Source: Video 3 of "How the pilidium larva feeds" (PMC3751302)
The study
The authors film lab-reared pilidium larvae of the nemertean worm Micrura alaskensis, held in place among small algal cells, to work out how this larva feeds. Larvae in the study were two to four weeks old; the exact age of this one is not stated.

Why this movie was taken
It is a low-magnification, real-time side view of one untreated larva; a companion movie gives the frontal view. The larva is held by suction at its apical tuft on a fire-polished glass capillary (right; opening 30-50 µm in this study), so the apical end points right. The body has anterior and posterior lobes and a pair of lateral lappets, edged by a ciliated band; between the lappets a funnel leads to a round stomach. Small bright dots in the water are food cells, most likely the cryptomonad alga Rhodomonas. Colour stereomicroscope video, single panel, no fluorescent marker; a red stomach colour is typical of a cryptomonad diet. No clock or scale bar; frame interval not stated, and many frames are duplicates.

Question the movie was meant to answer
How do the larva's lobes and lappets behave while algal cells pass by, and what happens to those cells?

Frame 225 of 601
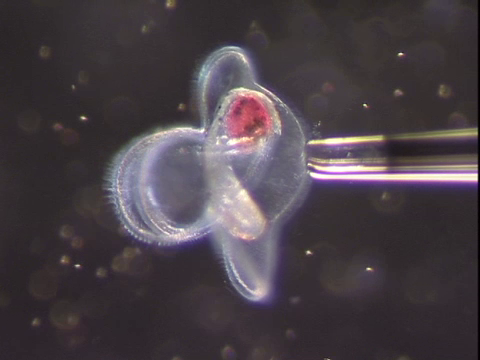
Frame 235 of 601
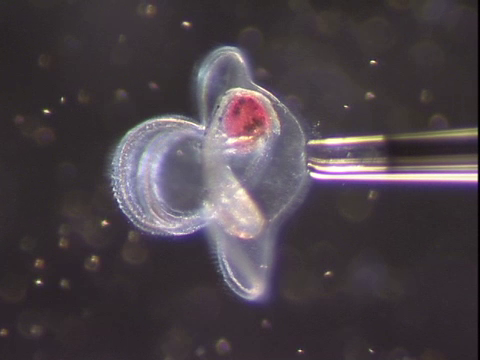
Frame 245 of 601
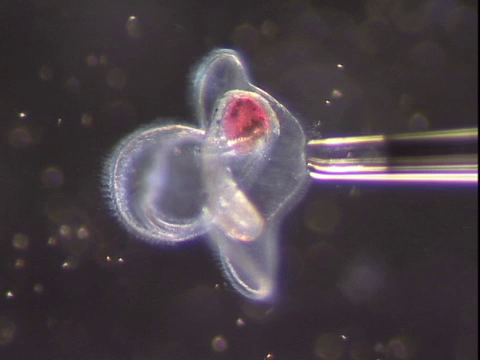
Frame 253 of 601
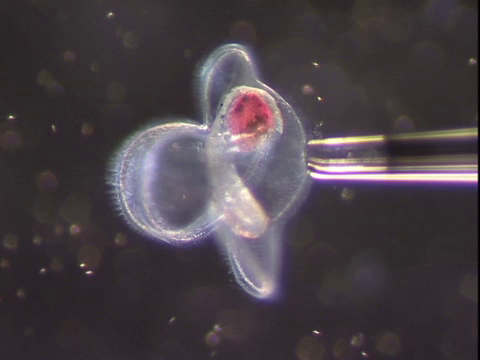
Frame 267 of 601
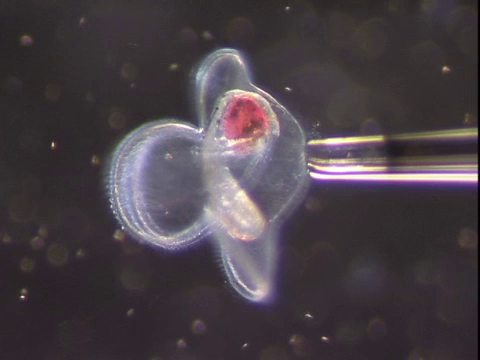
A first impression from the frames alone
A brief kink in a short stretch of rim coincides with the arrival of the second alga. Seen: at 245 only the middle of the inner rim bends inward and blurs, while the outer rim stays spread with its cilia extended. The notes place a sharp speck on that bent rim at 247, moving inward as the rim straightens. By 253-258 it lies over the lappet, and it is later followed to the stomach wall. Inference: the rim may be divided into independently contractile stretches, and a small inward kink may be enough to move a cell across the edge. This differs in shape from the broad pull at 217 and from the lower-edge pull at 453, so the larva may have several local capture movements. The study's high-speed view of another larva supports a local rim pull as a capture movement.

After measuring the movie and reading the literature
Flap edge flicks open to admit an alga
For about a tenth of a second, a good part of one flap edge of a ribbon-worm larva flicks aside as a single alga passes inside; the source paper pictures this very event and describes such local flicks.

What cannot be tested comes first: one side view sampled every 33 ms cannot show whether the alga touched the margin, which muscle acted, or how far the rim moved in depth. One count also goes against a simple reading: of five rapid movements examined in this movie, a newly admitted alga was visible in two (215 and 245). None was seen after about 179 or 543, and 449 moved a cell already inside.

For the event at 245 (one event, one larva), the movement is real. The inner lappet margin is smooth at 243, bent and blurred at 245, most displaced at 247 and nearly smooth by 253. It is not a small middle kink. Across 12 tracing settings the peak shift was 18.5-21 px; 43-76% of the traced arc moved more than 6 px and 28-45% more than 15 px. The moved sector includes the upper rim. Quiet intervals gave 0-5%, except one tracing failure of 21%. The outer rim was not unchanged: its top edge dropped 7-10 px.

The alga is first detected on the bent margin at 247 and is further in by 249. A search of the open vestibule found no comparable speck there earlier, and the bend had begun by 245, so the reader's main refutation was not met. Outer rim, cilia and algae stay sharp, which excludes a whole-image focus change. Frontal movies show lappets swinging outward, so the apparent inward pull is probably an opening seen side-on; that is inference.

Margin opening appears in all three other movies opened, with a cell seen going in for two of three. In side-view high-speed clips the crossing was seen in three of four.

The source paper already contains the event. Fig. 1G's 0.62 s panel shows this bent margin with both captured cells marked. The text says lappets flex open along a third or fourth of their perimeter, and Fig. 2 is titled for independent deformation of any part of the band. Fig. 3, the proposed phalloidin test, shows a continuous marginal bundle with spaced radial striated fibres. This fits local control, but it does not show a rim divided into separate contractile stretches.

One side result, from one cell: the second alga stayed low in the vestibule until about 447 and reached the funnel mouth during the next flick. I did not follow it to the stomach.

Verdict: a genuine capture flick, overstated as a small local kink, already figured and explained.

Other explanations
1. Whole-image focus change or stage movement (0.02). For: the moved margin is blurred. Against: outer rim, cilia and algae stay sharp, lower inner rim stays put. Movement of the margin itself out of the focal plane is likely and belongs to the best explanation.
2. Postural re-expansion after the withdrawn posture of 225-241, no capture function (0.03). For: the lappet was slowly re-expanding. Against: a fast shift in the opposite direction, with a cell appearing in the next sampled frame.
3. Spontaneous flick, cell admitted by chance or dragged in (0.05). For: trigger contact unseen; 3 of 5 rapid movements examined show no newly admitted cell. Against: high-speed clips pair margin opening and cell entry, and Fig. 4D shows movement following a cell's pause at the margin in another larva.
4. A separate movement type from 217. For: a different sector and larger peak at 217 (up to about 30 px, mostly upper rim). Against: moved shares overlap (43-76% against 47-79% at >6 px). Better read as the same kind of flick placed elsewhere; one event of each cannot settle types.

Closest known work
PMC3751302 (source, opened) is nearest: same larva, same event, same reading. Left as new: only my rim-displacement numbers and the cell track; no new biology.
PMC3014920 (opened, keyword passages): development of the same species; feeding from 66 h; the passages returned describe no lappet flicks.
PMC3670813 (opened, keyword passages): marginal neurite bundles and sensory cells in pilidium lobes of Lineus albocinctus; the passages returned contain no behaviour.
PMC4017827, PMC3658900: search listing only, not opened.

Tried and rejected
Automatic brightest-spot search locked onto the rim, replaced by local tracking. Single-setting rim fractions proved threshold-sensitive, replaced by ranges. 'Only the middle bends, outer rim stays spread' rejected. Splice or duplicate artefact rejected for sampled frames. 'Every flick admits a cell' rejected: visible in 2 of 5. Arrival at the stomach wall not confirmed. Four literature searches found no later paper on this behaviour. Fig. 1G scale too coarse to quote micrometres.

